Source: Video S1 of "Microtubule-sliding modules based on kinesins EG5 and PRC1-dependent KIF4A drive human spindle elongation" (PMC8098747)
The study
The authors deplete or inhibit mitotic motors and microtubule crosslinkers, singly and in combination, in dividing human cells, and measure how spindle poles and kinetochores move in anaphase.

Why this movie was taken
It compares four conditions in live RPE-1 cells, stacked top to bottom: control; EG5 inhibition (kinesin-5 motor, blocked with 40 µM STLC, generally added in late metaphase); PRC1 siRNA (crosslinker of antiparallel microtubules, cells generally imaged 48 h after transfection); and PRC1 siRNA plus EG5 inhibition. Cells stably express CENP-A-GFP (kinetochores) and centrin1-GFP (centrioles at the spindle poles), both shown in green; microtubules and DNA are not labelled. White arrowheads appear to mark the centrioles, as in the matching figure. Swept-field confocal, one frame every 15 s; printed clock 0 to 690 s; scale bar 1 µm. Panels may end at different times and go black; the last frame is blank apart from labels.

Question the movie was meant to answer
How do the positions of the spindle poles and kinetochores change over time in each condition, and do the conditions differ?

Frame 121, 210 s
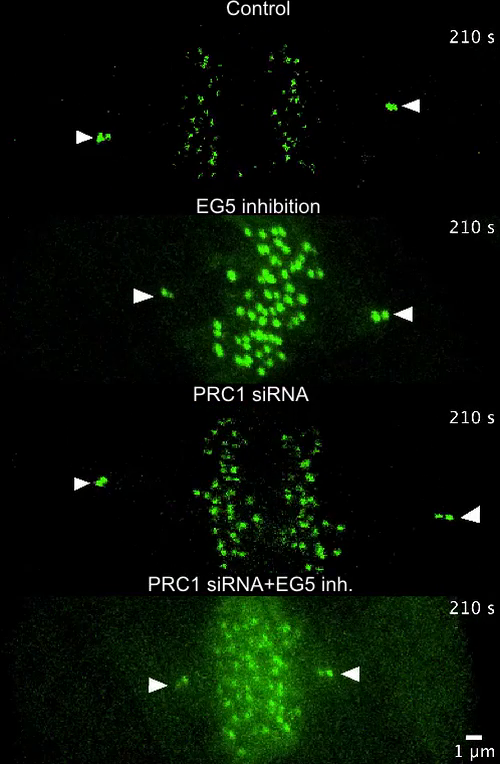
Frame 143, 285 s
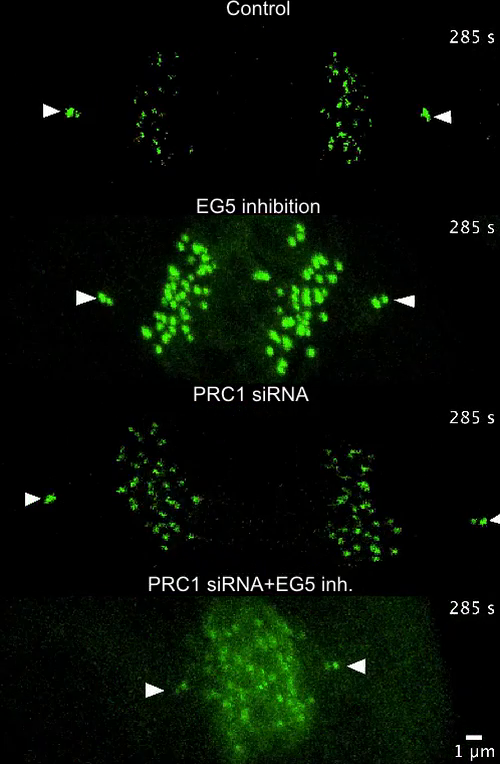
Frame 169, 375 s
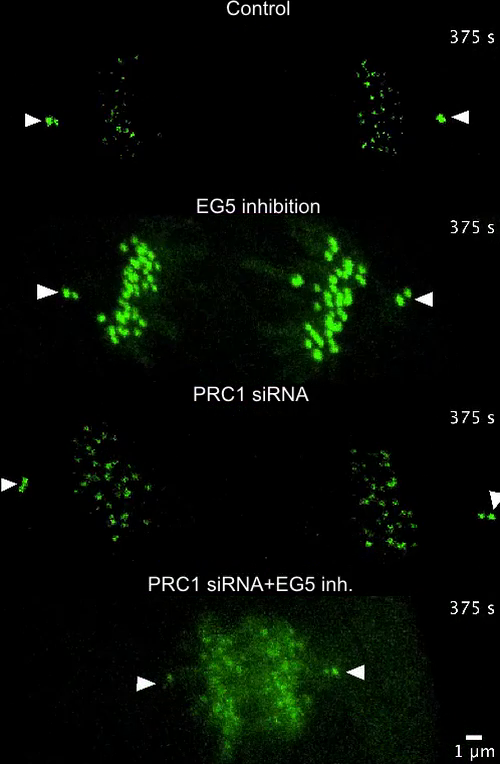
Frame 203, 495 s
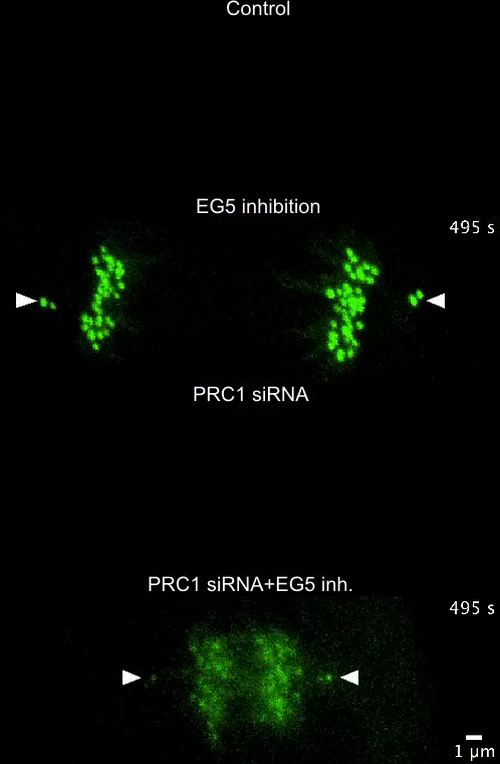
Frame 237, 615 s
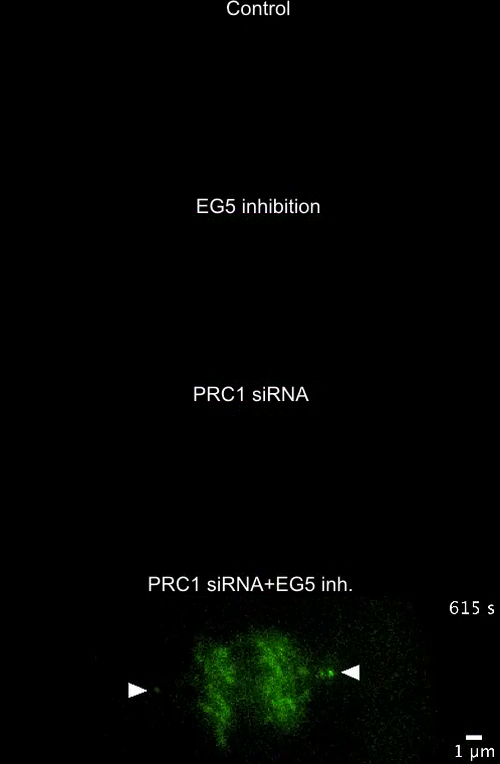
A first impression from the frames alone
Stalled anaphase set still narrows sideways: lateral compaction without pole separation. The kinetochore mass spans almost the whole panel height until about 285 s. It then narrows across the spindle to roughly two thirds of that height by 375-495 s, while the poles gain only about 2 µm. The control and EG5-inhibited sets narrow similarly as they segregate. The notes follow only axial distances. If real, mitotic exit and chromosome clustering proceed in the stalled cell, and pole separation is what selectively fails. That would argue against general arrest or ill health. Bleaching of peripheral signal and cropping of the panel at the start are the main alternatives.

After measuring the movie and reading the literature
Blocked chromosome sets still draw together sideways
In four example human cells whose spindle was stopped from lengthening during division, the chromosomes still gathered into a narrower mass, as they do in normally dividing cells, although this does not show that the cells finished mitosis.

What cannot be tested here comes first: there is no mitotic-exit marker, no 3D data and no experiment on cause, and each condition is one example cell.

What is seen is solid. In the cell lacking PRC1 with EG5 blocked, the kinetochore mass narrows across the spindle from 8.1 µm at 270 s to 5.5 µm at 510 s while its length along the spindle stays near 6 µm. A second segmentation gives 7.4 to 4.8 µm, and single bands narrow too, while the poles gain 1.4 µm. Control, EG5-inhibited and PRC1-depleted cells narrow as they segregate, though the control curve is noisy. Dimming the 270 s image does not reproduce the effect, and only unrealistic clipping does. After about 300 s the edges lie inside the panel; before that, cropping hides the true width, and narrowing has already begun.

It repeats in every testable movie, giving 4 of 4 EG5 double or triple perturbations. The PRC1 knockout with EG5 blocked narrows from about 12.4 to 8.0 µm while its mean dye signal rises, later than its non-induced neighbour. KIF4A with EG5 narrows from 8.5 to 4.5 µm and the kinesin-6 combination from 8.5 to 6.4 µm, although their poles move slightly closer. Narrowing therefore does not need pole separation in 3 of 3 such cells with labelled poles.

The cause is inferred. In the main cell, axial distance to the pole hardly changes during the narrowing, which suggested a separate gathering process. Two further cells count against generalising that: in both, chromosomes approach the poles as they narrow, so converging, shortening fibres may suffice. Clustering may add to this. Against a purely sideways effect, the knockout mass later shrinks along the spindle as well.

The first reader's wider reading is partly supported. Remodelling continues, so these cells are not frozen. But compaction is not exit: slow separation is known to delay exit, and the source paper shows one KIF4A + EG5 cell in long arrest without a furrow. Others do reach a telophase-labelled stage. Failure is not confined to the poles either, since poleward movement is slower.

The paper already states that elongation is the main defect and that anaphase A continues. Figures 1C, 2A, 3A and 4A display the narrowing; the movement plots I saw, including Figure S1, are axial. End-of-anaphase clustering is established. What remains new is a width measurement, of modest interest.

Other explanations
1. Bleaching: rejected (0.02). Dimming alone does not narrow the measured width, and the dye-labelled cell narrows as mean signal rises. Strong clipping would narrow it but gives far too dim a peak.
2. Crop: rejected after about 300 s and in mmc3 and mmc6, where edges are free. It does hide the starting width in the main cell.
3. Rotation or defocus: unlikely (0.05). Blur widens, and narrowing recurs in 4 of 4 cells. A single projection cannot exclude it for the main cell alone.
4. Plain anaphase A with converging fibres: not rejected. It is part of the preferred explanation and enough by itself in mmc5 and mmc6. In the main cell a rigid slide down a cone fits poorly, since axial distance stays 3.5-3.8 µm. The fall for outer kinetochores (about 5.0-5.8 to 4.6-4.9 µm) is partly a restatement of the narrowing, because 'outer' was defined by transverse position.
5. Slow relaxation after EG5-inhibitor spindle collapse: possible (0.1). Pole distance fell from 14.6 to 10.9 µm by 150 s, mostly before the narrowing; in mmc6 poles were still shortening early on.
6. Sick or arrested cells: compaction argues against a frozen cell but does not refute arrest. Fig S3F shows one KIF4A + EG5 cell in long anaphase arrest without furrow.

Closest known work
Nearest: PMC8098747 (source, opened). Same cells; states that anaphase A persists while elongation fails, and shows furrows and telophase-labelled cells. Left as new: only the transverse width measurement.

PMC8786303 (Ki-67 review, opened in passages): chromosomes reach maximum compaction and cluster at the end of anaphase. Same process; no elongation-blocked spindle in the passages read. Cites Mora-Bermudez 2007 (not opened).

PMC6706241 (opened in passages): slow chromosome separation delays cyclin B1 loss and exit, which goes against reading compaction as exit. Cites Fonseca 2019 on interchromosomal compaction in anaphase, by title the nearest named process; not found by my search and not read.

PMC11346515 (opened in passages): RPE1 chromosome volume is constant to early anaphase, then rises, so a narrower set need not mean denser chromosomes.

PMC1853238 (abstract only): PLK1 inhibition blocks elongation but not anaphase A; same dissociation by another route.

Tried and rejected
Bleaching simulation; panel-edge contact check; other three panels as positive controls; spot-to-pole distances, which led me first to favour independence from axial approach; the same measure on two more blocked cells went against that and I dropped it. My first reading of mmc6 was by eye; it is now measured. The combined height in KIF4A-only cells stays at 7.2-7.8 µm because sets are offset; single bands narrow. Two-cluster sister separation in the main doubly treated cell (2.8-3.6 µm) is unreliable because bands overlap. Summed dye intensity was not used, because the display saturates.

